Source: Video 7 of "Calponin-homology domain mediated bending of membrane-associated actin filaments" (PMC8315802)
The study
The authors purify the N-terminal, actin-binding part of fission yeast Rng2 (residues 1-189), a member of the IQGAP protein family, anchor it by a histidine tag to a flat artificial lipid bilayer on glass, and ask what it does to actin filaments.

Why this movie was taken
It tests what happens when a motor is added. This is a cell-free assay. Actin filaments (purified rabbit muscle actin, part of it labelled with Alexa488; white on black) are held on the bilayer by the Rng2 fragment, which can move within the membrane and is not visible here. Rabbit skeletal muscle myosin II filaments, also not visible, were added with ATP. No other actin cross-linker was added. One panel, TIRF microscopy, which shows only fluorescence close to the glass. The printed clock runs from 0 to 830 sec; the paper does not say whether 0 is the moment of myosin addition. Scale bar 1 µm.

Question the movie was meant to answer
How do the shape, position and arrangement of membrane-bound actin filaments change over time, if at all, after myosin II filaments are added?

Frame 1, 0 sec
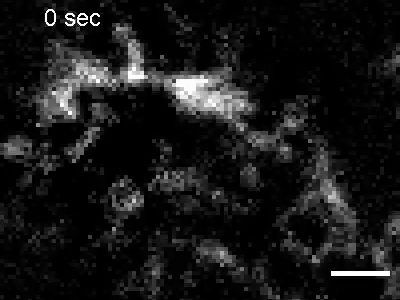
Actin filaments here lie on a fluid lipid bilayer, held by the actin-binding end of Rng2, the IQGAP protein that in fission yeast helps build the cytokinetic ring. Because each His-tagged tether can drift in the membrane, filaments are confined to the surface but can still slide or bend. Myosin II filaments carry many motor heads at both ends. Using ATP, the heads walk toward actin's barbed ends, so a myosin filament gripping two actin filaments can slide one past the other, and uneven pulling or drag can buckle, compact or break them. The experiment asks what this force does to Rng2-held actin with no other cross-linker added.

At 0 sec the actin is unevenly gathered. A broken arc of dense patches, several micrometres long, probably holds many overlapping or bundled filaments, since its signal far exceeds that of the faint strands nearby. Some actin is already curved: a loop roughly 1 µm across adjoins a brighter strand, and a smaller, ring-like patch about half a micrometre wide lies apart from it. Rng2 tethers may impose this curvature, but myosin could already have contributed, because the clock's zero may not mark its addition. One frame cannot show whether anything is moving or under tension.

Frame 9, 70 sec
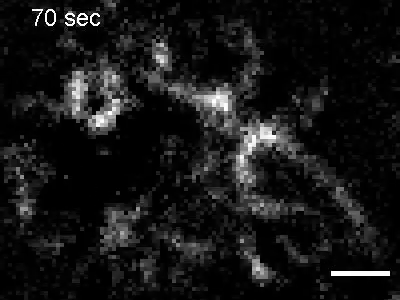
The actin is being actively remodelled: Rng2-held filaments are sliding, bending and gathering into curved bundles within about a minute. At one end of the arc, the dense patches curl around a dark centre by 30 to 40 sec and then part from the rest, leaving an almost closed ring about 1 µm across. The arc's broad middle patch loses nearly half its area and condenses into a compact focus, displaced about half a micrometre toward the other end. There, a thin strand appears by 40 sec and brightens into a hooked bundle joined to a long, gently curved strand.

Myosin filaments probably pull neighbouring filaments together, but curling need not be motor-driven: in the same study's recordings without myosin, single filaments bend on Rng2 into rings within seconds. The net shift here is far slower than unloaded muscle myosin sliding in other assays. The actin-binding domain of Rng2 itself strongly slows actin on muscle myosin II (PMC9610768), and opposing pulls and tether drag may add to this. Curvature alone does not ensure stability: the original loop and small ring both lost their shape.

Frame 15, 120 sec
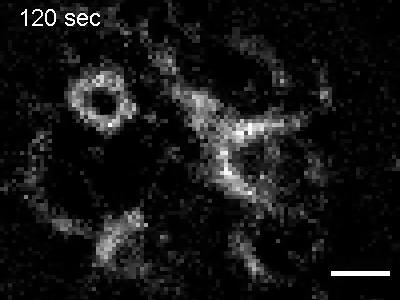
The actin is now sorting into two fates: one ring closes and persists, while the neighbouring network keeps being pulled about. The ring's gap fills by about 90 sec, and actin becomes more evenly distributed around it by 110 to 120 sec, probably as filaments slide along a shared curved path. The ring stays about 1 µm across and its opening does not shrink, so it is rounding up without visible constriction.

The hooked bundle moves about a third of a micrometre toward the former compact focus, which spreads into a band and merges with it. That focus was therefore temporary. The hook first curves smoothly, then becomes angular by 120 sec, as expected if tension pulls its arms straight from a shared junction. The long strand separates from it by 90 sec, bends, then largely fades. Motor-driven breakage or release is plausible, though filaments leaving the membrane would also disappear in TIRF. Elsewhere, faint actin organises into a broad arc and a denser curved bundle, so bending continues beside this pulling.

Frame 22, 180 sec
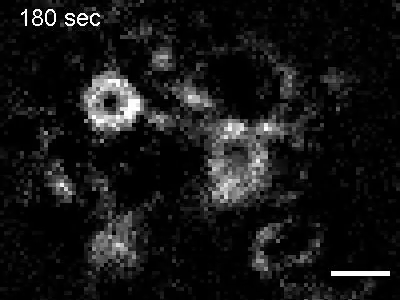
Bending is now winning over pulling: the actin curls into further rings, and the first ring starts to tighten. Its opening narrows from nearly half a micrometre to about 0.3 µm, while its outer width falls only slightly and its actin signal rises. The filaments are therefore probably sliding into a denser, thicker band, though recruited actin could add to the signal.

The angular hook rounds by 130 sec, loses most of its link to the neighbouring band, and curls into a nearly closed loop by 150 to 170 sec. By 180 sec actin partly fills its centre, so this loop may be compacting less evenly. My earlier two-fates reading was thus too sharp. A short bundle elsewhere also bends into an incomplete ring about 1 µm across, suggesting a curvature that the Rng2 tethers favour and motor sliding helps filaments adopt. Meanwhile the faint broad arc breaks into pieces, and the denser curved bundle collapses into a diffuse patch, so not all bent actin closes.

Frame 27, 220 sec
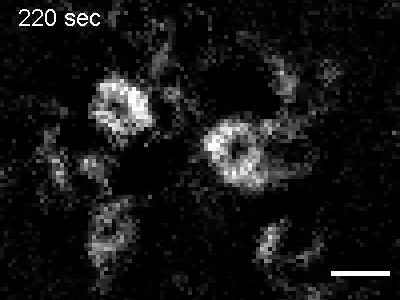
The bundles keep curling and tightening into rings, and the two main ones start to draw together while actin inside each is still being redistributed. In the first ring, actin piles up on the side facing its neighbour from 190 sec, squeezing the opening into a slit by 210 sec. A small adjacent patch fades as this side bulges, so the ring may be taking in nearby filaments. By 220 sec actin is more evenly spread again and the opening is partly filled, yet outer width stays near 1 µm. Uneven myosin pulling around the loop probably causes this transient lopsidedness.

The neighbouring loop clears its centre, then shortens from about 1.5 to 1.2 µm while its actin band brightens, as expected if sliding packs filaments closer. Faint strands still trail from its far side. The centres of the two rings come about 0.3 µm closer, to 2.0 µm, with both moving, which suggests a pull between them through sparse filaments. The diffuse patch I called collapsed now opens into a faint ring, so its disorder was temporary. The incomplete ring, however, remains open, its actin gathering mainly into one arm.

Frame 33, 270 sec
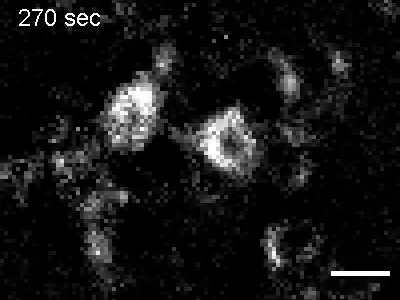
Both rings keep compacting, at different rates, while nearby strands reshape them and they draw closer together. The first ring's actin shifts toward a neighbouring strand from 240 sec; that strand shortens and joins the ring by 260 sec. The ring then stretches into an oval along the strand and fills most of its opening. Myosin probably reels the strand in, feeding actin to that side. The ring's centre nevertheless moves about 0.2 µm toward the second ring, not up the strand, and the second ring moves nearly 0.3 µm toward it, so their separation falls from 2.0 to 1.6 µm. Paired movement in opposite directions cannot be field drift; myosin pulling through sparse filaments between them is the likelier cause.

The second ring's trailing strands briefly outline a fainter side loop around 240 sec, then thin and disconnect by 270 sec, through breakage, release or absorption. Free of them, the ring narrows further, from about 1.1 to 1.0 µm across, with little change in its opening. Its outline turns angular where a faint strand meets it, suggesting tension.

The faint ring fills and straightens into an elongated bundle, so it was another temporary state. The incomplete ring's main arm bends more sharply, but its ends remain apart.

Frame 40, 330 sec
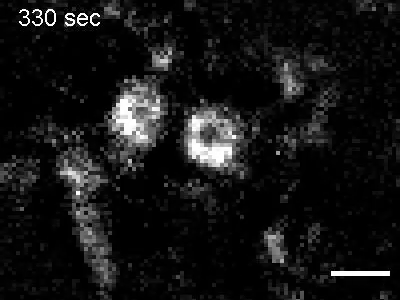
Both rings shift actin around their loops, and the first has nearly lost its opening while the second tightens slightly further. The second ring's angular corner rounds by 280 sec, and the strand there shortens into the ring by 300 sec as the ring shifts about a quarter of a micrometre toward the first. The ring is then about 0.95 µm across, with an opening near 0.3 µm, and holds that size. In the first ring the band draws inward until the centre is nearly as bright as the rim by 320 sec, with little change in total signal, so this is compaction of actin already there. Rings on Rng2 in this study's myosin-free recordings keep an open centre, though those last only seconds, so myosin probably drives the compaction.

The second ring's densest actin moves along the loop from the side facing the first ring to an adjacent side. The first ring's dense region travels in the same rotational sense, and its oval shortens slightly. Myosin sliding filaments of similar polarity around each loop could explain this, though actin exchange could too.

Outside the rings, pulling wins: the elongated bundle's hooked end swings to a neighbouring patch and, by 310 sec, straightens into a 2 µm bundle. A faint broad arc forms by 300 sec, then fragments, while the incomplete ring shrinks to one short arm.

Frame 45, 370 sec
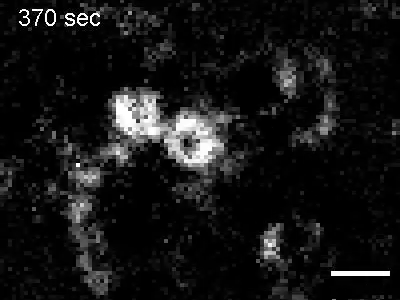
The two rings complete their approach and, by 370 sec, their actin meets in a narrow bridge. The second ring does most of the travelling in this interval, about 0.35 µm, and most of it falls between 350 and 370 sec, just as the bridge appears at 360 sec and strengthens. Myosin probably pulls on filaments linking the two, and the fluid membrane lets the tethered ring follow; the surge in movement as the link forms makes passive drift less likely. The second ring stays near 1 µm across while its opening narrows slightly. Its dense actin continues around the loop in the same rotational sense, then spreads more evenly. The first ring shortens from an oval to a rounder, compact shape of about 0.9 µm whose opening is all but gone by 340 sec. Its densest side stays put, so my circulation reading holds better for the second ring.

The straight bundle bends and breaks into patches from 350 sec, some linked toward the first ring, suggesting uneven pulling or severing. The faint broad arc re-forms, and a faint arm opposite the short one is visible again, so that incomplete ring had not been wholly lost.

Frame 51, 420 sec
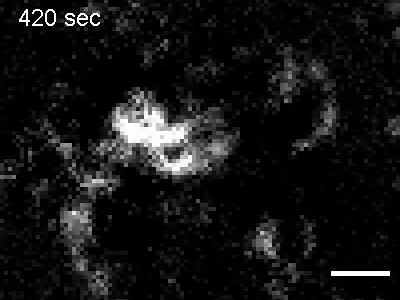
The two rings are fusing through a shared actin band, and the second ring loses its even loop as it is pulled in. The narrow bridge thickens by 380 to 390 sec and becomes a dense bar, continuous with both rings, by 400 sec. Myosin probably slides overlapping filaments from the two rings along each other, drawing actin into the zone where they meet.

The second ring's opening shifts about 0.3 µm and flattens but does not close. Actin on its far side thins into a diffuse fringe, leaving two bright arms by 420 sec, so filaments there have probably been pulled around toward the bar or left behind as the ring moved. The first ring likewise concentrates its actin toward the junction, while its opposite edge fades. Merging therefore redistributes actin rather than constricting either ring evenly.

The faint broad arc keeps its curve, and the incomplete ring stays open as its brighter arm dims. Patches from the former straight bundle remain loosely linked, with strands still reaching toward the first ring.

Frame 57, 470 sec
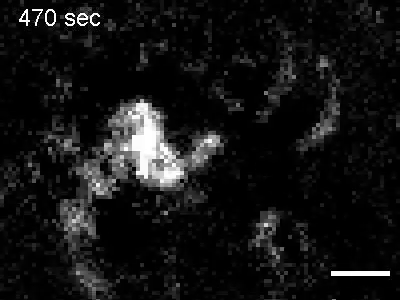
The fused rings are being reeled into one compact, twisted bundle, and the second ring does not survive the merger. Its opening fills by 430 sec as the shared band thickens, and by 440 sec its far side is lost, leaving a hook with one outstretched arm. The band meanwhile swings through roughly 60°, mostly by 450 sec, until it runs along one side of the first ring and into the hook. Off-centre myosin pulling probably turns the whole assembly on the fluid membrane, although filaments sliding into a new path could look similar.

The hook then tightens against the band, and by 470 sec its arm has parted from it as a short, separate bundle. Severing under tension or sliding apart could both cause this.

Beside the first ring, strands reaching toward the patches curl by 450 sec into a loop about 0.7 µm across, whose opening is partly filled by 470 sec. New curling thus continues as older rings merge. The broad arc stays curved.

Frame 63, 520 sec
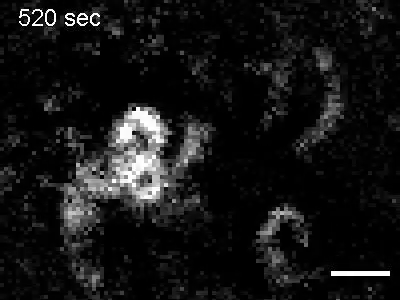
The compact actin bundle re-curls at both ends, so two joined loops emerge and the end state suggested at 470 sec was only temporary. A small opening appears in the hooked end by 480 sec, while the first ring's end bends over and nearly closes by 500 sec, producing a figure-of-eight. The dense bar between them loses signal as actin spreads around both loops. Myosin probably slides filaments out of the bar along paths bent by the Rng2 tethers, although some filaments may leave the bundle. The new lower loop, about 0.7 µm across, shifts roughly a third of a micrometre toward the side strands. Their own loop loses its opening after 500 sec and becomes a band joined to it, consistent with pulling between them.

The separated short bundle swings, then broadens and dims. Farther away, the incomplete ring's two arms connect at one end by 480 sec and lengthen into a C about 1.3 µm long, so independent curling continues, while the broad arc stays open.

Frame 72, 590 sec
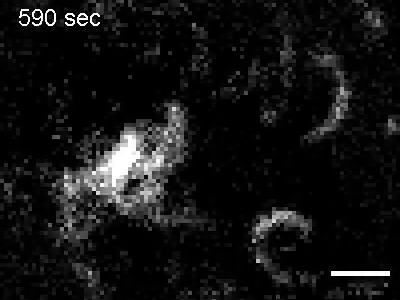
The figure-of-eight collapses as its actin is pulled to one side and packed into a dense, straight bar. The upper loop's flank nearest the separated bundle dims by 540 to 550 sec, while the opposite flanks of both loops brighten and align; by 570 sec they form one bar about 1 µm long, which then tilts slightly. Myosin probably slides the loops' filaments into parallel overlap, where tension outweighs tether-favoured bending. Loops and bar therefore look interconvertible, without one stable end state. The lower loop keeps a small opening, but its rim fades as actin shifts to the bar or leaves the surface.

The separated bundle moves about 0.3 µm back and rejoins by 570 sec as a faint arm, so its earlier parting was reversible. The side band meanwhile thins into diffuse strands, perhaps feeding the bar.

Away from this pulling, the C becomes a smoother, thinner curve with actin concentrated in its hooked end, yet stays open. The broad arc also narrows and bends slightly more.

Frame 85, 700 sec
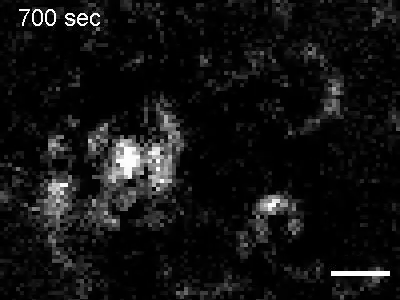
The actin is now contracting into small, dense foci while the links between them give way. The straight bar was temporary: by 610 sec it has become a dense cap with two arms around the lower loop's opening. By 630 sec the arms fade and the cap condenses, leaving a focus about 0.4 µm across by 700 sec. A flanking band separates from it across a gap that clears after 670 sec, while the side strands lose their link by 650 sec and gather into their own patch. In other actomyosin assays, myosin pulls filaments into similar clusters and tears weak connections; that probably happens here, although filaments leaving the surface and bleaching could add to the dimming.

The C also contracts, from about 1.3 to 0.8 µm in its main part. Its lower arm fades as the hooked end brightens, which bleaching cannot explain, so filaments are probably sliding into overlap there. It stays open. The broad arc thins and breaks into segments by 680 to 700 sec, so its long-lasting curvature was not permanent.

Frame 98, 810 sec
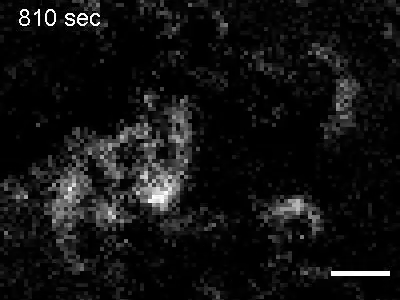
The contraction into foci proves reversible: the dense focus and its flanking band rejoin by 720 sec into a bar about 1 µm long, so the gap I read as failing links was temporary. The bar then loosens. By 780 to 790 sec it has become a broad patch with two brighter spots, and by 810 sec its actin is concentrated at one end, with faint strands looping away and reaching toward the side patch. Myosin probably still slides filaments in and out of overlap, since this much redistribution is hard to explain by bleaching. Bleaching or filament loss may still account for the lower peak signal.

The C smooths into an arch, then loses most of one arm by 810 sec, again without closing. The broad arc's main segment condenses around 730 sec, then re-extends into a curved band, so its breakup was not final either. Between 790 and 800 sec all structures jump together by about a third of a micrometre and then hold still, so this is a stage or field shift rather than motor pulling.

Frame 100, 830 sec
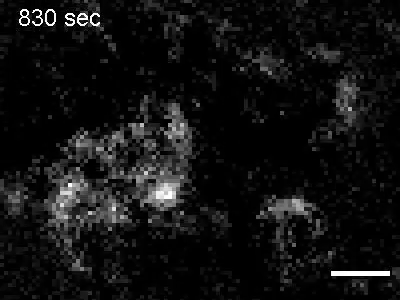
The actin is still being rearranged when the record ends, with no settled ring or final cluster. Actin at the dense end of the broad patch gathers into a rounder focus about 0.4 µm across, while its fainter shoulder thins by 830 sec. Myosin probably draws filaments into overlap there again, as it did before 700 sec. Faint strands still loop from the focus toward the side patch, so contraction remains local rather than collapsing the whole network.

The arch's missing arm is faintly outlined again at 830 sec, so the loss I noted at 810 sec may not have been complete, though the signal is near background. The broad arc's main segment separates from its upper piece. Over the whole movie, Rng2-held actin curls into rings, the two main rings tighten and draw together, and their merged actin then repeatedly compacts and reopens. Myosin's share remains inferred, because no motor-free record of the same dense actin layer is available.

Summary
Rng2 fragments hold actin filaments on a fluid membrane, where the filaments can slide, bend and gather. Rng2 alone bends filaments, as the study's myosin-free recordings show; myosin II probably adds the ATP-driven pulling between them. From uneven patches at 0 sec, actin curled into a first ring, closed by about 90–120 sec, and a second, nearly closed by 150–170 sec. Both then tightened. The first went from about 1.1 to 0.9 µm across by 340 sec and lost nearly all its opening; the second narrowed from about 1.4 to 0.95 µm by 300 sec and kept an opening near 0.3 µm. Nearby strands appeared to feed into the rings and tug on them. From about 160 sec the rings also approached each other, their centres closing from 2.4 µm to about 1 µm at 370 sec, when they bridged. They shared a dense bar by 400–420 sec and lost their separate forms by 470 sec. The merged actin then became a figure-of-eight (500–520 sec), a straight bar (570–590 sec), a compact focus (700 sec), and finally a loose network with one focus (830 sec). Away from this cluster, a C and a broad arc stayed open, repeatedly changing length and curvature.

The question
The movie answers partly. It clearly shows membrane-bound actin changing shape, position and arrangement: patches become rings (0 to 220 sec), the rings contract (120 to 340 sec), move together and join (160 to 420 sec), and their actin packs into a bar and then a focus (590 and 700 sec) before loosening and partly regathering (720 to 830 sec). Ring contraction is therefore real, but it is interrupted by merging, and later compaction is local and reversible. The study's other myosin recording shows the same process carried further: one ring there fills in and shrinks from about 1.05 to 0.8 µm within minutes. A myosin-free ring kept its width of about 1.3 µm and its open centre, but was followed for only about 16 sec. The movie alone cannot show how much myosin causes, because myosin is invisible, its time of addition is uncertain, and no matched motor-free record exists. Late dimming could also include bleaching or actin leaving the surface.

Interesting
1. Rng2 alone sets ring curvature within seconds, yet here rings shrank below that size over minutes, and slowly. The actin-binding domain of Rng2 strongly inhibits actin sliding on muscle myosin II (PMC9610768), so the protein that bends the filaments may also brake the motor. Confidence is moderate for contraction and low for braking, since that domain was free in solution in that work. Measure many rings over minutes at several tether densities and myosin doses, including none.

2. The rings merged and later foci reopened (370–830 sec). Contacts may be too temporary to lock in contraction without added cross-linkers. In another membrane assay, myosin filaments rearranged and broke actin only at low ATP, where heads stay bound longer (PMC3545444), so the ATP level may decide this. I am confident of the reopening, but not of its cause. Vary ATP, add a cross-linker such as alpha-actinin, and image labelled myosin with actin.

3. Dense actin shifted around both rings in the same rotational sense (first ring about 190–320 sec, second about 300–350 sec). In the study's recordings with marked plus ends, all three filaments curl with the same handedness, so rings may be built from filaments of shared polarity; the observed sense is pointed-end first, as myosin would drive actin. Confidence is low: the shifts are faint, and exchange or uneven loading could look similar. Such rings would also offer myosin few antiparallel pairs, leaving open how they contract. Sparse single-filament labelling with marked barbed ends during contraction would test this.

